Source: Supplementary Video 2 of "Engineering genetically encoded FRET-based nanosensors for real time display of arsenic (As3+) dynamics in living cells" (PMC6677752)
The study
The authors build a genetically encoded arsenite sensor by placing the bacterial arsenic-binding protein ArsR between two fluorescent proteins, ECFP (donor) and Venus (acceptor), and test it in vitro and in bacteria, yeast and human cells.

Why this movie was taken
It is the mammalian-cell test. HEK-293T cells were transiently transfected with the sensor variant SenALiB-676n and imaged live on a confocal microscope (63x oil) with 10 µM As3+. Excitation was at 420 nm, with emission collected at 485 nm (ECFP) and 540 nm (Venus). The movie appears to be a single-panel, pseudocoloured ratiometric (Venus/ECFP) view; no colour key is printed, so which colours mean a higher or lower ratio is not known. The exact moment of As3+ addition relative to the first frame is not stated. The printed clock runs from 0 to about 10 min over 150 frames, about 4 s apart if evenly spaced. Scale bar 50 µm.

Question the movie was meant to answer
Does the sensor's ratio signal in individual living human cells change over time with arsenite, and if so how and when?

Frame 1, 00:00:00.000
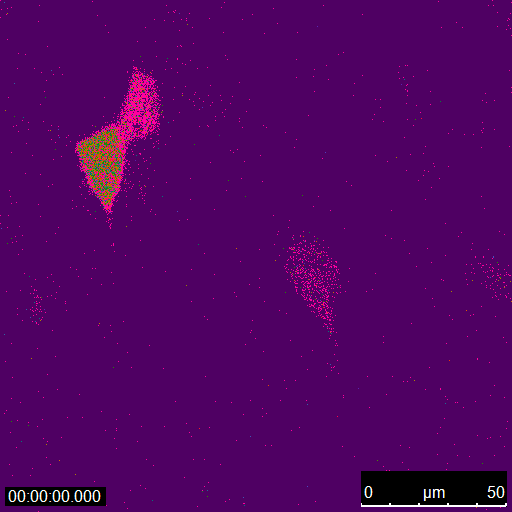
These HEK-293T cells make the arsenite sensor themselves, from a transiently transfected gene: ArsR sits between ECFP and Venus, so a change in ArsR's shape alters how much energy the excited ECFP passes to Venus. In bacteria, ArsR is a repressor whose cysteine thiols bind As3+, which changes its conformation and releases it from DNA; here that switch is borrowed as a detector. Arsenite is mostly uncharged at physiological pH and can cross aquaglyceroporins (PMC1440775); in another human line GLUT3 also contributes to uptake (PMC10705171). Inside, glutathione and protein thiols compete for it and efflux pumps remove it, so the sensor should report the arsenite available to ArsR rather than the total taken up.

At the start, one tapered cell holds mostly mid-scale ratios throughout its body, with a rim at the scale's clipped ceiling, the end opposite the background. A touching neighbour shows mainly ceiling pixels with gaps, a third, separate cell is sparsely detected, and fainter traces lie elsewhere, including beside the strong cell. This spread probably reflects uneven plasmid uptake, because a ratio built on few photons jumps to the ceiling or drops out; different arsenite levels cannot be inferred. The strong cell has no void as large as a nucleus, but mid-scale pixels thin out in a round patch near its taper, and the neighbour has two small gaps, possibly nucleoli or vacuoles that exclude the sensor. Since the time of As3+ addition is unknown, this is a reference state, not a proven arsenite-free baseline.

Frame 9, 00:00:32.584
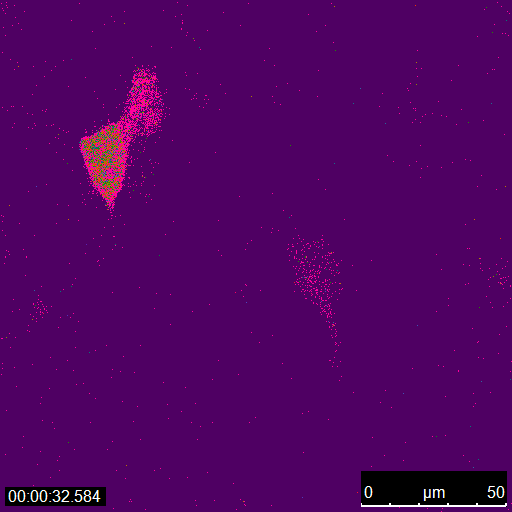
Over the first half minute the sensor readout slides gradually in all three main cells, with no sharp step that would mark arsenite arriving. In the strongly expressing cell's interior, pixels at the scale's ceiling rise from about 17% to 30% while almost none drop to background. So its readout moves away from the background end, toward the class already seen at its rim and in its neighbour. The neighbour and the separate cell meanwhile lose detectable pixels.

ArsR binding As3+ could change energy transfer this way, but lost pixels in weak expressers point at least partly to fewer photons. If the ceiling means a high Venus/ECFP ratio, which is the natural reading but is unkeyed, a dim donor channel that falls to zero in more pixels would also send them there. Bleaching or focal drift would affect all cells together. The touching pair shifts by only 1.5 µm, and the strong cell keeps its tapered body and contact, so there is no visible rounding or collapse. This trend is therefore not yet evidence of arsenite binding.

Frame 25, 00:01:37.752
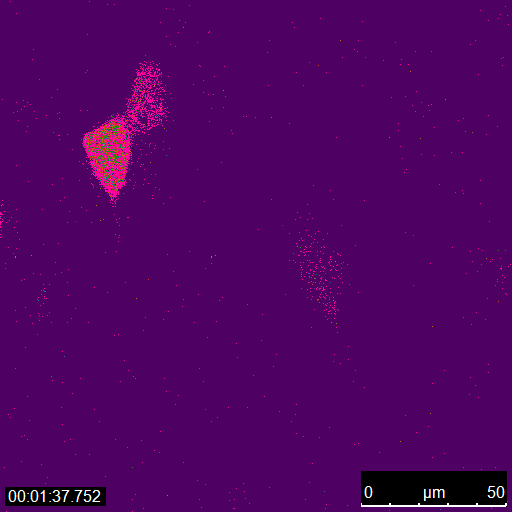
The sensor readout keeps sliding toward the ceiling of its scale over this minute, still without a step. In the strongly expressing cell the ceiling class takes over more of the margin and the tapered tip and rises from about 30% to 43% of the interior, while the centre stays mixed. This is unlikely to be arsenite advancing inward: a small solute, and probably the soluble sensor too, should mix across a cell this size in seconds. Thin regions holding less sensor in the light path would clip first if photons were being lost, and the weak expressers fit that, as the neighbour thins and the separate cell's slender process dims. Slow ArsR binding as arsenite accumulates could still add to the rise.

The ratios that remain on scale stay centred where they began, so most of the change is in how many pixels clip. The pair and a faint trace elsewhere shift about 2 µm in the same direction, and new signal appears at the field's edge, which suggests stage drift rather than migration. The round sensor-poor patch near the strong cell's taper stays in place within the cell, so gross defocus is unlikely. The pair stays in contact without visible rounding.

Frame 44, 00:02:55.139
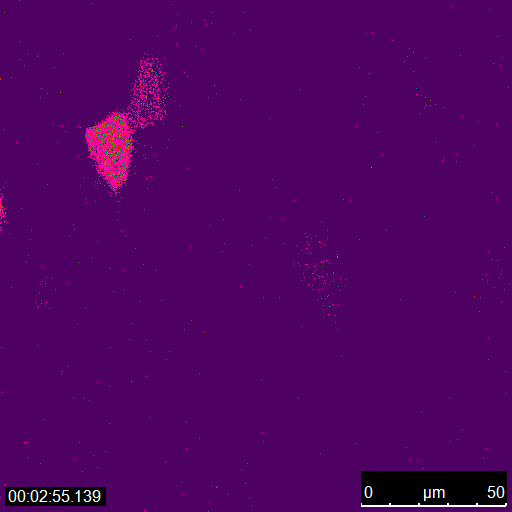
The sensor readout keeps moving toward its ceiling in the strongly expressing HEK-293T cell, and still without a step. The class that held its rim a minute ago now fills more than half of its interior, with mid-scale pixels scattered through the body and scarcer only in the round patch near the taper. That fits a change in the whole sensor pool. If "676n" denotes a dissociation constant near 676 nM, 10 µM outside could nearly saturate ArsR once it equilibrated, so a minutes-long slide would probably reflect slow entry and thiol buffering rather than slow binding.

Photon loss remains at least as good an explanation: the strong cell's margin begins to break into background gaps, the neighbour thins again and the separate cell is very sparse, whereas a pure ratio change need not erase sensor pixels. The pair and the cell at the field's edge shift together by about 2 µm, so drift continues, and the edge cell's larger patch is probably more of it entering view. The strong cell keeps its taper and contact, with no visible sign of acute toxicity.

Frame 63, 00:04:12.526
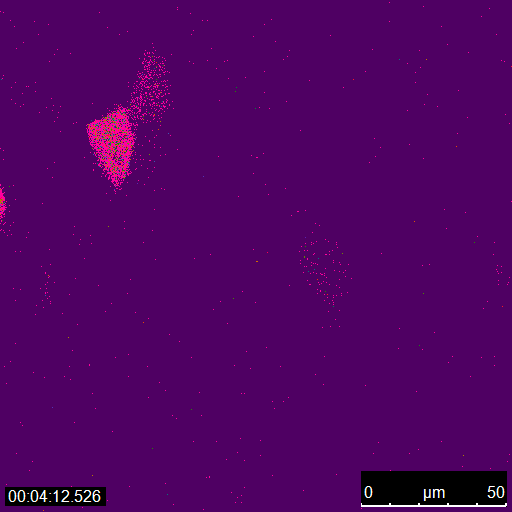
The sensor pool in the strongly expressing cell now changes in a different way. Ceiling pixels level off near 60% of its interior, while mid-scale pixels keep declining and background gaps double to about 10%. ArsR nearing equilibrium with arsenite would flatten a ratio, but it would not open gaps. Here the flattening reflects two balanced flows, mid-scale pixels reaching the ceiling and ceiling pixels dropping out, which is what continued photon loss would produce.

The weak expressers decline with it: the touching neighbour loses about a quarter of its remaining detected pixels, and the separate cell flickers around a lower level. A very sparse trace beside the strong cell, below the neighbour, stays faint, probably a weakly expressing cell or process; it does not brighten, so it gives no sign of new material entering focus. The pair again shifts about 2 µm and the edge cell enters further, consistent with continuing drift. The strong cell keeps its taper and contact.

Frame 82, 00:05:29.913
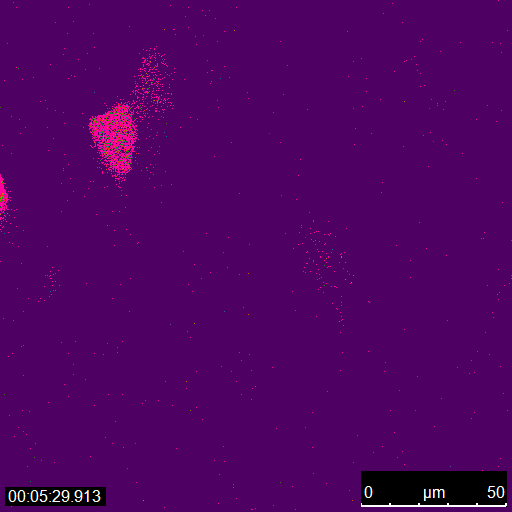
The strongly expressing cell now loses detectable sensor signal from its interior. Background-level gaps grow from about 10% to 17% while the ceiling share barely changes, and its margin and tapered tip become sparse. Arsenite-bound ArsR should settle at a new ratio without erasing sensor pixels, so dropouts inside the brightest expresser favour falling photon counts. The thinning tip is probably dimming rather than retraction, since scattered signal still marks its old outline. Gaps are most frequent in the round patch near the taper, as expected where less sensor lies in the light path.

The cell entering at the field's edge offers a rough comparison. Bathed in the same medium, it shows a solid ceiling region bordered by a mid-scale band and then a frayed rim. If it received less excitation while outside the scan, that favours bleaching in the cells scanned throughout, but stronger expression or thicker cytoplasm could also explain it. The neighbour thins further, the separate cell flickers without a clear trend, and the roughly 2 µm common shift is continuing drift.

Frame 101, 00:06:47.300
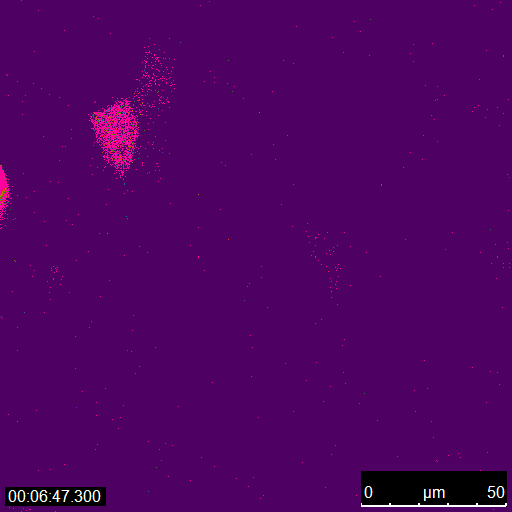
The strongly expressing cell keeps losing detectable sensor signal, gradually and with no step. Background-level gaps now fill about 29% of its interior, up from 17%, so the loss is faster than in the previous interval; fewer mid-scale pixels remain and its margin has frayed further. The touching neighbour thins in parallel, and the separate cell is sparser despite its flicker. Gaps cluster in a round patch about 3.5 µm across near the strong cell's taper. It holds the same place in the cell, so it is probably a structure that excludes the soluble sensor, such as a nucleolus or a vacuole.

The cell at the field's edge behaves differently: its visible part stays densely filled and its mid-scale band persists as drift brings more of it into view. Both cells share the same medium, so arsenite binding alone would not readily explain the difference, though uptake, thiol buffering or expression may differ between them. Cumulative bleaching fits well. If most of the edge cell lies outside the scan, soluble sensor diffusing in from there could replace bleached molecules, whereas fully scanned cells have no such reserve. Simply having more sensor would also hold its signal above the cut-off.

The strong cell keeps its taper and contact, and the common shift of about 2 µm is again drift, so no toxic response is visible.

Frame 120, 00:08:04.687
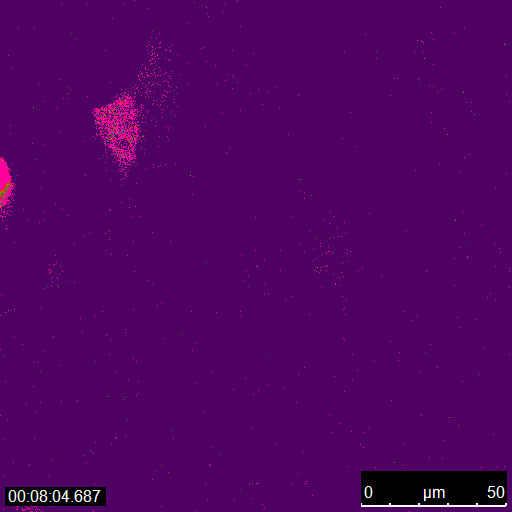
The strongly expressing cell goes on losing detectable sensor at nearly the same pace, again with no step: gaps rise from about 29% to 38% of its interior. Its tapered tip is now mostly scattered pixels and its touching neighbour thins slightly, while the separate cell only flickers. The round gap near the tip is now plain. It keeps its size and its place within the cell throughout, so it is a real sensor-poor compartment made obvious by dimming rather than one opening in response to arsenite. A nucleolus would fit, since human cells typically have two or three (PMC5705821) and the neighbour has two smaller sensor-poor spots, but a vacuole is possible.

The edge cell now shows more of itself, and its mid-scale band still lies between a solid ceiling region and a frayed rim. Freely diffusing arsenite and soluble sensor should not hold such a ratio boundary within one cell. The band more probably reflects sensor amount, cell thickness or detector clipping, which weakens comparison between the cells.

The pair and the edge cell again shift together by about 2 µm, so drift continues, with no visible rounding or detachment.

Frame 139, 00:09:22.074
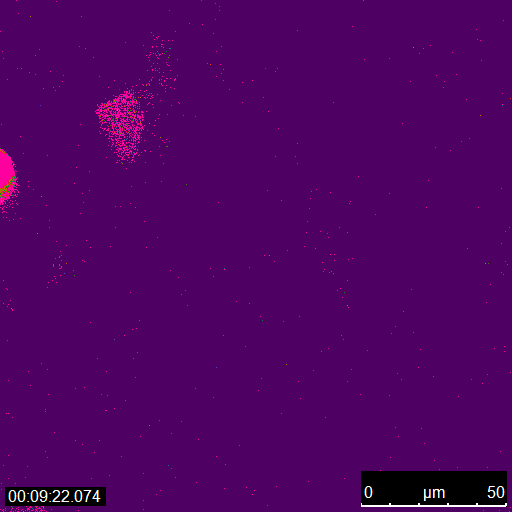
The strongly expressing cell is still losing detectable sensor steadily and without a step: gaps now fill about half of its interior, few mid-scale pixels remain, and its narrow tip is very sparse. The round compartment near the tip persists, although it is harder to pick out in a single frame as the surrounding cytoplasm thins. Because it stays a separate spot, the cell has probably not gone far out of focus, which makes bleaching the likelier cause of the loss. The touching neighbour thins, and the separate cell is reduced to occasional pixels.

The edge cell keeps its band as more of it enters view. From the band outward, it passes from mid-scale pixels to the ceiling class and then to sparse dropouts, the order the strong cell has followed over time. One likely explanation is that the display depends on how much sensor signal is collected: thinning cytoplasm lowers it across the edge cell, while bleaching lowers it in the strong cell. Inward from the band, the edge cell's ratio climbs smoothly into its solid ceiling; detector clipping is a likely cause, though a truly higher ratio there cannot be excluded.

ArsR may still be binding arsenite, but this decline does not isolate it. The pair shifts about 2 µm with continuing drift, without visible rounding or separation.

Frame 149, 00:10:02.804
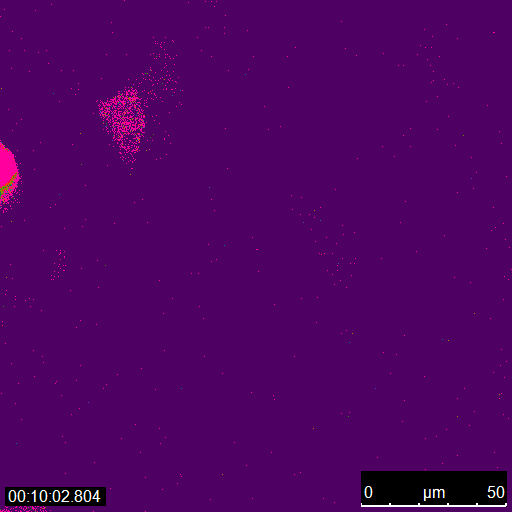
The sensor pool in the strongly expressing cell keeps thinning over these last 40 seconds, at about the pace of the minutes before: gaps rise from about 51% to 57% of its interior, though single frames flicker enough to hide it. The touching neighbour and the separate cell persist as fluctuating scattered signal. The edge cell's band stays in place within it as drift carries both cells about a micrometre, which supports a fixed property such as thickness or sensor amount rather than an arsenite front. The strong cell's round sensor-poor compartment is still there.

Across ten minutes, then, the strong cell changes without a step and in two overlapping phases. Mid-scale pixels convert to the ceiling, fastest in the first minutes, and then pixels drop out to background, fastest after about five minutes. The ratios that stay on scale remain centred near the same value throughout. Slow arsenite entry and ArsR binding could contribute, but bleaching and the clipped display remain unseparated from them. Separate ECFP and Venus traces, an untreated control and an arsenite-insensitive sensor would distinguish them. The pair remains attached without visible rounding, so no acute toxicity is evident.

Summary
These HEK-293T cells express ArsR between ECFP and Venus. If ArsR's thiols capture As3+, its change of shape should alter energy transfer from ECFP to Venus. Entry, glutathione buffering and efflux would set how much arsenite reaches it.

At 0:00 one tapered cell holds mostly mid-scale ratios, its touching neighbour shows mainly clipped pixels with gaps, and a separate cell shows little. The strong cell then changes in two overlapping phases. Until about 4:00, mid-scale pixels convert to the scale's ceiling, the end opposite the background, rising from about 17% to 60% of its interior. From about 4:00 to the end, pixels drop out to background, reaching about 57%, while the weak cells fade. The dropout is still going at 10:03. There is no step and no inward-moving front.

A cell entering at the field's edge keeps dense signal with a fixed band near its rim, which points to effects of sensor amount or thickness. A round sensor-poor compartment stays at one place in the strong cell. The pair and a faint cell shift together by about 16 µm over ten minutes, which is stage drift; the separate cell lags by roughly 3 µm, perhaps creeping slowly. The pair stays attached without visible rounding, so no acute toxicity is evident.

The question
The movie answers partly. The readout in the strongly expressing cell does change: it moves gradually to the ceiling of its scale over the first four minutes, then loses pixels. It does not show that arsenite causes this. The time of addition is unknown, no frame is a proven arsenite-free baseline, and whether the ceiling means a high Venus/ECFP ratio is natural but unkeyed.

Three findings favour falling photon counts. The ratios that stay on scale remain centred near the same value for ten minutes. Pixels drop out in every fully scanned cell, while the edge cell stays dense. And the neighbour in its first seconds already shows about the same mix of clipped and on-scale pixels as the strong cell after six minutes, when their dropouts match. A real change is not excluded: SenALiB's response was reported as only about 10% (PMC8470949), which this clipped, noisy display could hide. No response time can be assigned to arsenite.

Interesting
First, the edge cell's zones, from band to rim to dropouts, resemble the strong cell's sequence over time. This probably means the readout depends on sensor amount (moderate confidence). A biological version is possible too: abundant ArsR could itself buffer arsenite. Plotting raw ECFP and Venus against expression, with an arsenite-insensitive sensor as control, would separate these.

Second, the strong cell has no void as large as a nucleus, only a round sensor-poor compartment about 3.5 µm across, present from the start; the neighbour has two smaller ones. If these are nucleoli, the sensor fills the nucleoplasm around them (low to moderate confidence; vacuoles are the alternative). ArsR normally dimerises, and a dimer of this fusion should be near 130 kDa, above the 40–60 kDa often cited as the limit for ready passive entry, although slow entry of larger proteins has been recorded (PMC9437005). The sensor may enter as monomers or fragments, slowly as dimers, or during mitosis. A nuclear dye, a nucleolar marker, fractionation with a western blot, and nuclear-export variants would test this.

Third, the touching pair keeps unequal signal throughout, so there is no sign of sensor sharing (moderate confidence). They may be sisters that inherited unequal plasmid, or unrelated cells; lineage imaging after transfection would tell.

